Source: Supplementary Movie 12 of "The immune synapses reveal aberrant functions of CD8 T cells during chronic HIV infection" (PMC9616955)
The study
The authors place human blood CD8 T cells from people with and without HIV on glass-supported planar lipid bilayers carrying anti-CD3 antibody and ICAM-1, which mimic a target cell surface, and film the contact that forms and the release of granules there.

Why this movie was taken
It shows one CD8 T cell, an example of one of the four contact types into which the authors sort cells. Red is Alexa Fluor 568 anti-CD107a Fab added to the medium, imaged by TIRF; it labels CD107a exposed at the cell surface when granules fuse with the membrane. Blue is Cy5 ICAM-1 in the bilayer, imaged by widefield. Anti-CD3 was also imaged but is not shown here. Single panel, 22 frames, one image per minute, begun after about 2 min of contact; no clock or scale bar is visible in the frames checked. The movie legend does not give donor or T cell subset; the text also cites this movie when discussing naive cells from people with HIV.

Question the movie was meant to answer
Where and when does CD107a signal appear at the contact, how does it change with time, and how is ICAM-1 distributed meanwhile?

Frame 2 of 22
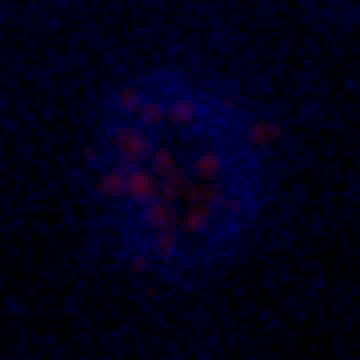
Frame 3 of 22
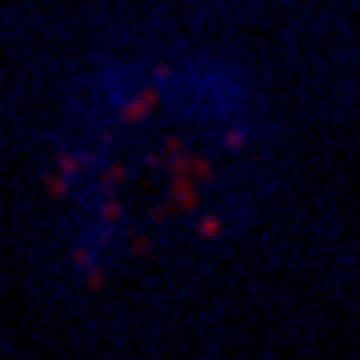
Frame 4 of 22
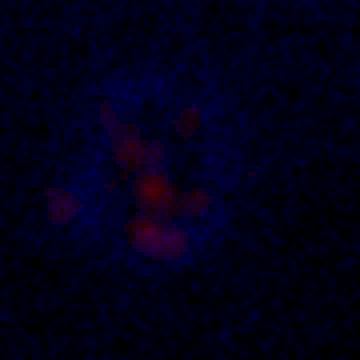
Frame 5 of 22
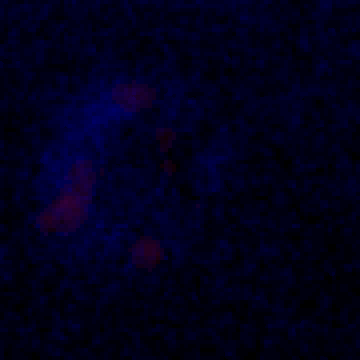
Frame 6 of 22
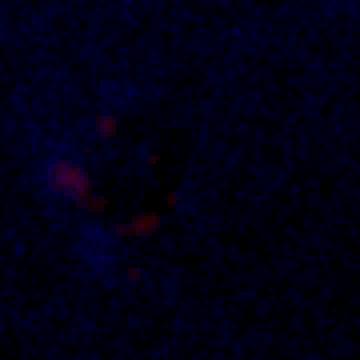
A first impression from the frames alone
The strongest adhesion seems to circulate around the contact, first one way and later the other. Seen: the side with most ICAM-1 changes in order. Early it is on one flank (frame 2), then the upper arc (3), the opposite flank (5) and the lower part of that flank (6). After a quiet period, weak enrichment lies at the lower border (12), on the flank (13), at the upper border as a compact patch (15), and as faint haze toward the other flank (17). Neighbouring sides follow one another in both episodes, in opposite directions. The notes treat these as separate losses and re-engagements. Established knowledge: protrusive actin waves can travel sideways around the edge of spreading cells. Inference: LFA-1 engagement may follow such a wave, which would explain why no ring is maintained. There are only four or so positions per episode at one image per minute, and several patches are barely above bilayer level, so chance ordering is a serious alternative.

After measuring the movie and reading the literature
Brief adhesion ring collapses to one side
In one filmed T cell the adhesive contact favoured different sides in different minutes, but a nearly complete ring interrupted the supposed circuit and the order was no better than chance, so the simplest reading is a short-lived ring that was lost from one side first.

The first reader saw the ICAM-1-rich side change in order around the contact and proposed a travelling adhesion wave. I measured ICAM-1 by angle around the anti-CD3 focus, using Movie 11 of the same cell. The cause cannot be tested here: there is no actin label, one image per minute, and no bright field of this cell.

The changing sides are partly real. Frame 3 is strongest over the top, frame 5 on the upper left, frame 6 on the left. But frame 2 is already a near-complete ring, ten of twelve sectors above noise, with a direction that changes with the annulus chosen. Frame 4, which the reader left out, is a full ring, twelve of twelve, with no preferred side. The ring closed before it was lost from the right. The later episode is thinner: single sectors in frames 8, 9, 12, 15 and 17, frame 13 below threshold, and nothing in 10, 11, 14 and 16.

Both selected episodes run one way, but random positions do so a quarter of the time, and shuffled frames 42% of the time. Including frame 4 breaks the early order. One post-hoc late subset reaches P=0.047, resting on frame 13 and a step of -178 degrees whose direction is arbitrary. A four-position test cannot prove absence. None of three other cells, one per other contact type, rotates; the other focal cell opened has no ICAM-1 accumulation.

The simplest reading is a weak ring that forms, fluctuates and is lost from one side first, once in this one cell. Anti-CD3 forms a horseshoe open to the left in frame 6, and its centre shifts left by 21 and 12 pixels after frames 5 and 6. Across the ten frames with ICAM-1, its side lay within 60 degrees of the next shift in six (P=0.046). That is weak: frames 3, 8 and 9 disagree, the largest shift follows a frame without ICAM-1, and stage movement is not excluded. Cell movement is therefore an inference. Later patches are probably separate re-engagements; unrelated chance engagement throughout is the main rival.

The paper reports weak, transient ICAM-1 in some focal cells and plots its loss. Figs 1, 6 and 7 and Supplementary Fig 2 do not show angular order. Ring fluctuation and symmetry breaking on anti-CD3 and ICAM-1 are described for mouse CD4 cells. Adhesive actin waves are known in other cells and outward waves in T cells. No search returned circumferential ICAM-1 waves. The wave is not supported, though not excluded.

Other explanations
1) Circulating actin-driven adhesion wave (first reader), about 6%. For: steps +62,+23 deg in frames 3,5,6; best profile shift 2 to 3 is +90 deg at r=0.75; one post-hoc late subset at P=0.047. Against: full ring in frame 4; best shifts +90, +150, -150, +30 deg with r down to 0.26 at 4 to 5; no order beyond chance; 0 of 3 other cells rotate. Untested: fast ICAM-1 with F-actin, Arp2/3 inhibition.
2) Independent engagements at unrelated sides as the whole account, about 20%. For: order no better than chance; single-sector patches; empty frames between. Against: frames 5 and 6 persist (zero-shift r 0.49) and the weak link to displacement (P=0.046).
3) Imaging or display as the whole account, about 4%: background brighter at the top, scale changes between frames (corner SD 7.3 to 11.9; map). After the fit, frames 18-22 still average 52-110 deg with no sector above z=4, so weak late directions toward the top are biased, especially 13 and 17. Cannot make frames 2-6.
4) Wobble or rotation of the whole cell carrying a fixed patch, about 5%: the paper says focal cells wobble; not testable without bright field.

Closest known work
Nearest: PMC7049817 (opened in part): naive mouse CD4 T cells on anti-CD3/ICAM-1; the F-actin/integrin ring 'undergoes continuous fluctuations' and symmetry breaks before motility. Same: ring fluctuation, then one-sidedness. Differs: mouse CD4, mainly coated glass, not focal contacts. What is left as new: only one example of side-to-side change in a focal human CD8 cell, with no new mechanism.
PMC9616955 (source, opened in part): same transient, sporadic ICAM-1; no angle.
PMC5775504 (opened in part): human naive CD8 cells on anti-CD3/ICAM-1 spend more time as kinapses; cell tracks, not ICAM-1 side.
PMC3206032 (opened in part): integrin engagement follows ventral F-actin waves in U2OS and other adherent cells; nearest to the proposed wave, but not T cells and not round the rim.
PMC12936205 (opened in part): outward actin waves in mouse CD8 synapses on bilayers; radial, follows TCR clusters.
PMC2707003 (abstract opening only): LFA-1 ligation gives asymmetric NK spreading.
Six searches (22-24, 30, 31, 35) returned no report of ICAM-1 circulating round a T cell synapse; the search covers titles and abstracts only.

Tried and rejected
- Strongest side by peak sector, vector mean and several annuli: frame 2 (and 4, 12) direction unstable.
- Permutation of frame order, with and without frames 4, 8, 9, 13: only one post-hoc subset near 0.05.
- Rotational cross-correlation of successive profiles: no consistent rotation.
- Far-field registration for stage drift: inconclusive, r 0.15-0.27 in the anti-CD3 channel (first attempt errored).
- ICAM-1 side against next anti-CD3 displacement: 6 of 10 within 60 deg, P=0.046, exploratory and with clear counter-examples.
- Same order test in Movies 10, 14, 16: sides persist (mean step smaller than shuffled, P 0.0006-0.004) without rotation; the asymmetry is mostly weak and this version centres on the ICAM-1 footprint.

